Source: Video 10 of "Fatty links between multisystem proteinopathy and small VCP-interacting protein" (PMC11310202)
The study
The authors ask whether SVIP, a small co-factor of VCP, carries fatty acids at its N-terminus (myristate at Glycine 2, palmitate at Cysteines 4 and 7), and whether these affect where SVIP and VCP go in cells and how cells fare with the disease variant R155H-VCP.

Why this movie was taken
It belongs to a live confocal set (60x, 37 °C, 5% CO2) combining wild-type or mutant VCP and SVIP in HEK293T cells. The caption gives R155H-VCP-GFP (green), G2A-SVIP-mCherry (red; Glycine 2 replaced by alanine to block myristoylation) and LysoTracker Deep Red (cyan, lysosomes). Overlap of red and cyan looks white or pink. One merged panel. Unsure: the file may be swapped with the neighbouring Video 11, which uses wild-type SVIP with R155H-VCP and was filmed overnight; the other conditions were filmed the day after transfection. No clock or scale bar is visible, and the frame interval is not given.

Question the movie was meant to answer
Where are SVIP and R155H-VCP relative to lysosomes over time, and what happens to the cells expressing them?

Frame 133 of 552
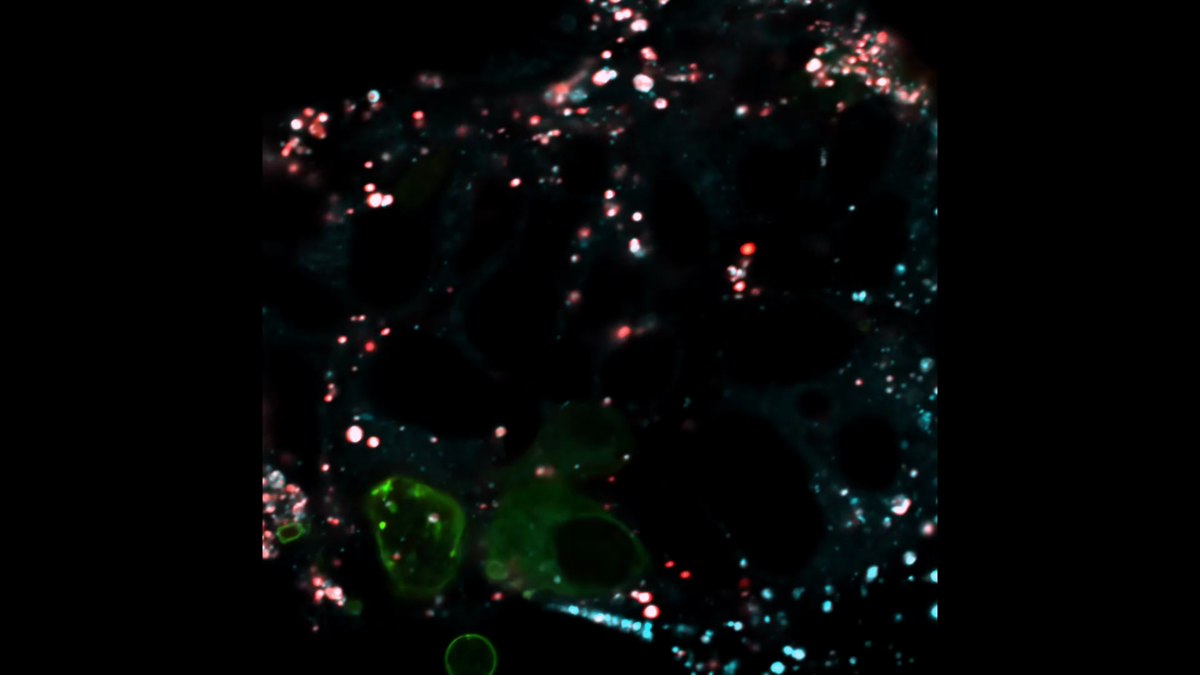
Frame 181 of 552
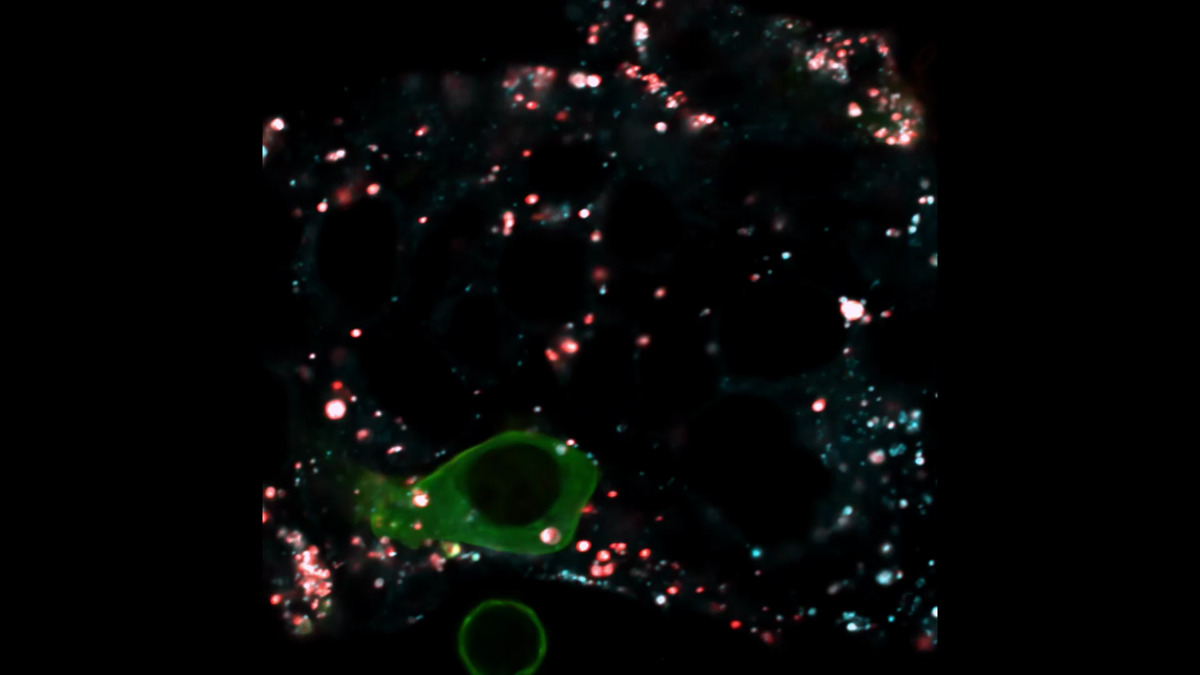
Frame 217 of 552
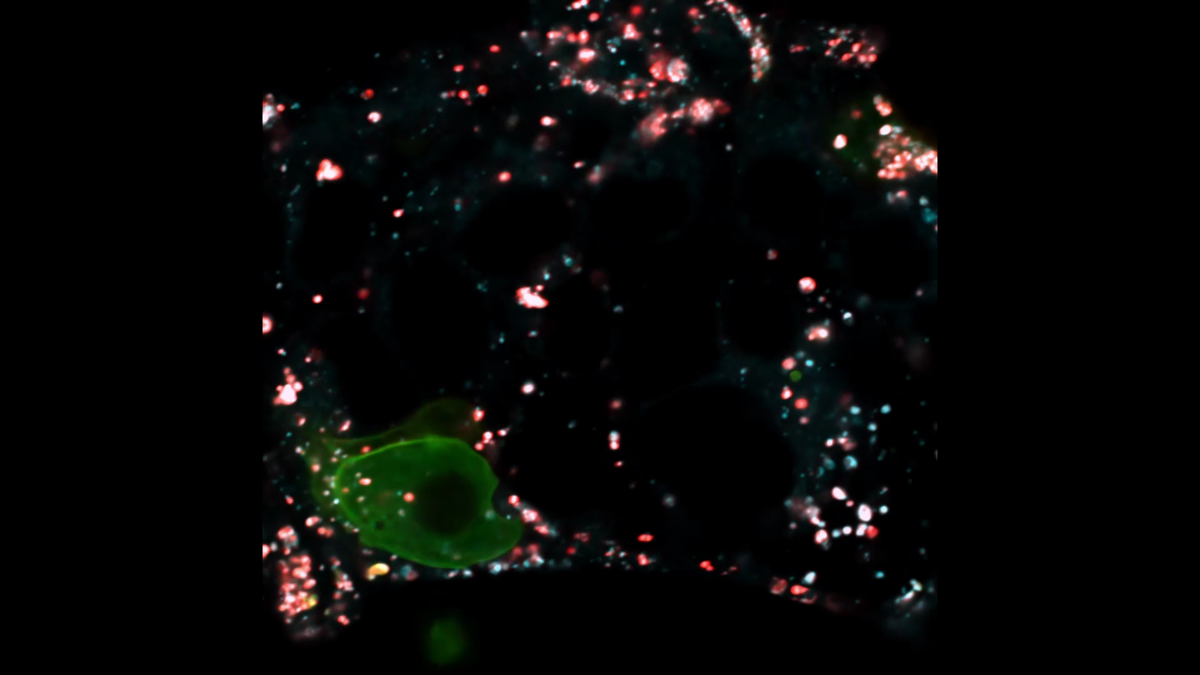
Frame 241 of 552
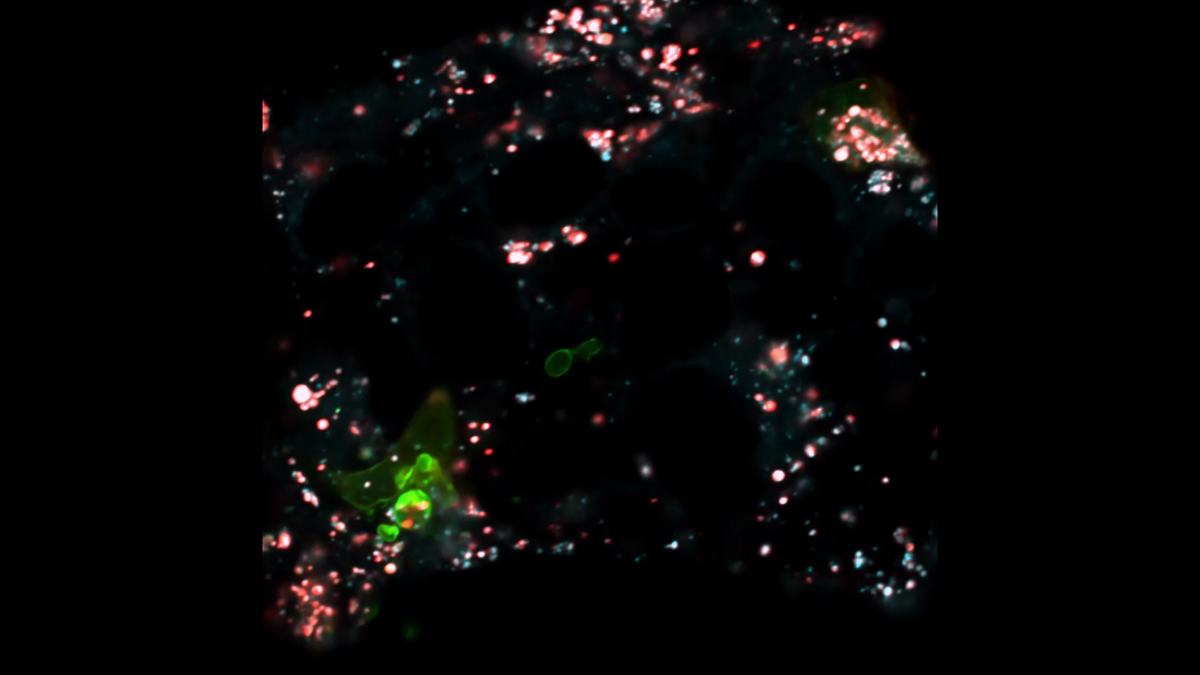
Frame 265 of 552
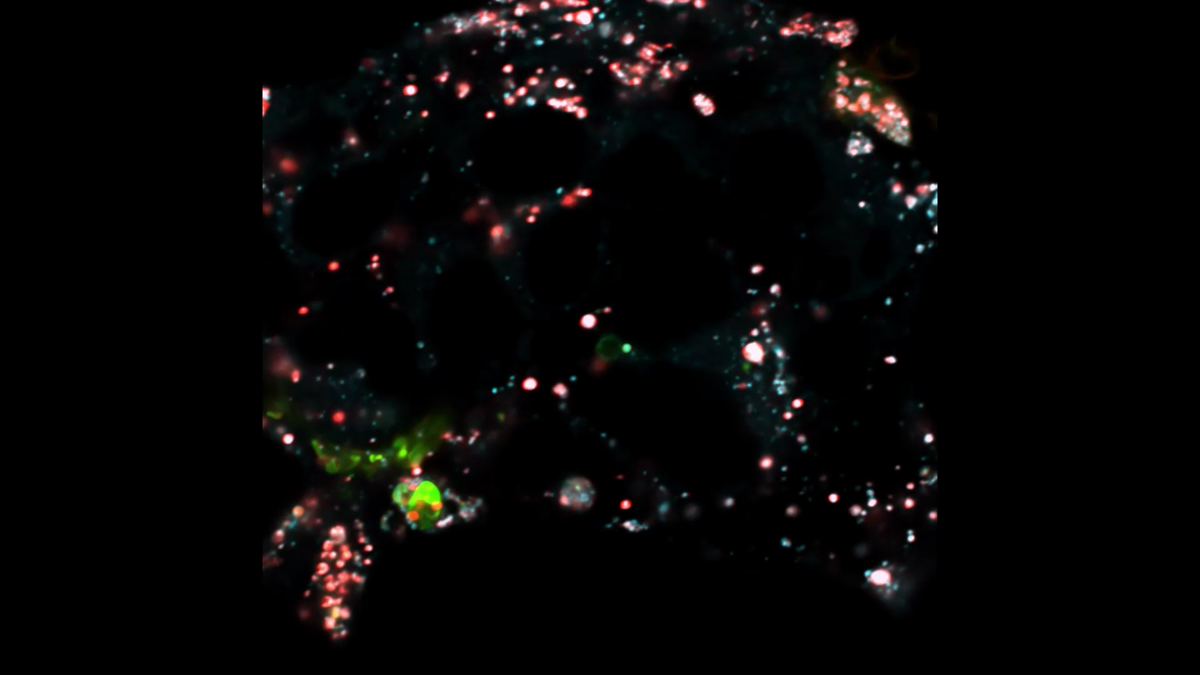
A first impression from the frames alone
Diffuse SVIP is visible mainly where VCP is expressed, while VCP-negative cells show only vesicular SVIP. Frames: nearly all cells contain SVIP-positive vesicles, but cytoplasmic or edge SVIP is evident mainly in cells with visible VCP, most strongly the colony-edge cell; nuclei and cytoplasm of VCP-negative cells look dark in this channel. Inference: VCP may retain or stabilise SVIP outside lysosomes, the reverse of SVIP recruiting VCP. Alternatives are co-transfection giving both proteins at high levels, GFP crosstalk, or VCP-negative cells holding only acid-stable mCherry remnants or acquired material. The near-universal vesicles alongside rare VCP cells are themselves unusual for mosaic co-transfection.

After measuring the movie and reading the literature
Diffuse SVIP beside VCP is probably just co-transfection
In this movie red SVIP spread through the cell is seen only where green VCP is also made, but in a second movie two cells show spread-out SVIP with little or no tagged VCP, so the pattern more likely marks which cells took up both DNAs than VCP holding SVIP outside lysosomes.

SVIP is a small lipid-anchored partner of VCP. The first reader saw SVIP in the cytoplasm or edge mainly where R155H-VCP was visible and proposed that VCP may hold SVIP outside lysosomes. The decisive tests (single-label controls, a dye-only control, VCP depletion at matched SVIP) do not exist in these movies, so cause is inferred.

The contrast is partly real. Away from puncta, 17 of 20 samples of VCP-positive cells, from about six cells, are redder than the 90th percentile of VCP-negative area. Leakage of GFP could explain most early samples: only 2 of 6 exceed the leakage estimate, but 14 of 14 late ones do. A late nucleus that excludes VCP still contains red. The display is clipped, so dark means below a floor.

The movie appears to be the wild-type-SVIP condition: Fig. 7A matches the neighbouring file to G2A, Fig. 7B matches this one, and the supplementary text agrees.

The proposed mechanism does poorly in the closest comparison. Video 7 uses the same two proteins without LysoTracker. Its one bright cell is diffusely and edge-labelled with SVIP for about 8 hours of recording before VCP-GFP rises, and a dim neighbour is diffusely red without green. The bright cell does carry weak green, 29-84 times less than red, so it is VCP-poor and not proven VCP-free. In the paper, SVIP alone is on ruffles and throughout the cell (Fig. 2C), and a VCP-binding mutant stays on membranes (Fig. 6B), although that mutant still binds R155H-VCP weakly. R155H-VCP is accompanied by less SVIP, not more (Figs 4A, 5C, 6A), though cell death may contribute. Earlier work shows the opposite direction, SVIP relocating VCP (PMC3164199).

The simplest reading, an inference, is mosaic co-transfection: cells that took up both DNAs show both proteins. Five other movies were opened; none supports VCP-dependence, and the two G2A movies cannot decide.

The red puncta in nearly all cells remain unexplained. They are present in the first image, when diffuse red is at the floor in sampled positions. In two G2A movies, VCP-negative LysoTracker puncta redden during imaging, though total punctate red rises in only one. Dye signal, autofluorescence, acquired mCherry and real SVIP are all possible; released mCherry is known to fluoresce in lysosomes (PMC3931630).

The paper already mentions lysosomal SVIP in VCP-negative cells, and Fig. 7B shows the faint red in the VCP-positive cell. What is left as new is a small uncontrolled count, and a caution that these puncta need a dye-only control.

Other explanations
1) VCP retains or stabilises SVIP outside lysosomes: about 6%. For: 17 of 20 samples here; the two bind (Fig. 3C). Against: Video 7 (2 cells), Fig. 2C, Fig. 6B, lower SVIP with R155H-VCP. Needs VCP depletion or SVIP matched for level; cannot be run.
2) Crosstalk as the whole explanation: about 8%. For: 4 of 6 early samples do not exceed the crosstalk estimate. Against: 14 of 14 late samples do; a red nucleus without green. The 0.25 factor comes from shed rings, which may themselves carry SVIP.
3) Dying cells release SVIP from lysosomes: about 6%. For: VCP-positive cells die. Against: in one fixed box red and green appear in the same step (frames 389-401), before break-up; in Video 7 red precedes green.
Separate and unresolved: identity of red puncta in VCP-negative cells. In both G2A movies cyan puncta redden during imaging (mean red 4.6 to 14.2, cyan 25.6 to 18.1 in MOESM13; red 7.9 to 20.9, cyan 27.3 to 22.4 in Video 9). Total red summed over puncta rises only in MOESM13 (27,114 to 36,611) and is flat in Video 9 (22,447 to 22,270), so selection and fewer puncta contribute. In Video 8 mean red is flat (18.6 to 20.7) while cyan falls. Dye spill-over, photoproduct, autofluorescence, acquired mCherry or real SVIP all remain possible; Video 3, without dye, also has scattered red dots.

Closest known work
PMC11310202 (source, opened): same constructs; reports lysosomal SVIP in VCP-negative cells and shows diffuse/edge SVIP without VCP-GFP. Left as new: only the within-movie count of diffuse red by VCP status, which the paper does not plot. PMC3164199 (passages opened), nearest independent result: SVIP relocalises endogenous VCP to plasma membrane, foci and vacuoles, needing myristoylation and VIM, with some SVIP at the surface apart from VCP vacuoles; direction SVIP to VCP, fixed HeLa, WT VCP. PMC3931630 (passages opened): mCherry is cleaved from lysosomal luminal fusions and the released tag still fluoresces there; not SVIP. PMC10085801 (abstract only): cleaved red tags accumulate in C. elegans lysosomes.

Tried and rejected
Crosstalk alone: rejected for late samples (14 of 14), not for early ones (2 of 6 exceed the estimate). Fixed-box timing of red against green: limited because cells move. Treating VCP-negative puncta as SVIP: unsafe. The file list's G2A label: rejected from Fig. 7. A search for LysoTracker Deep Red photoconversion found nothing relevant, so that is only a suggestion. An earlier statement that median green was at background in Video 7 needed narrowing: weak green above background is present.

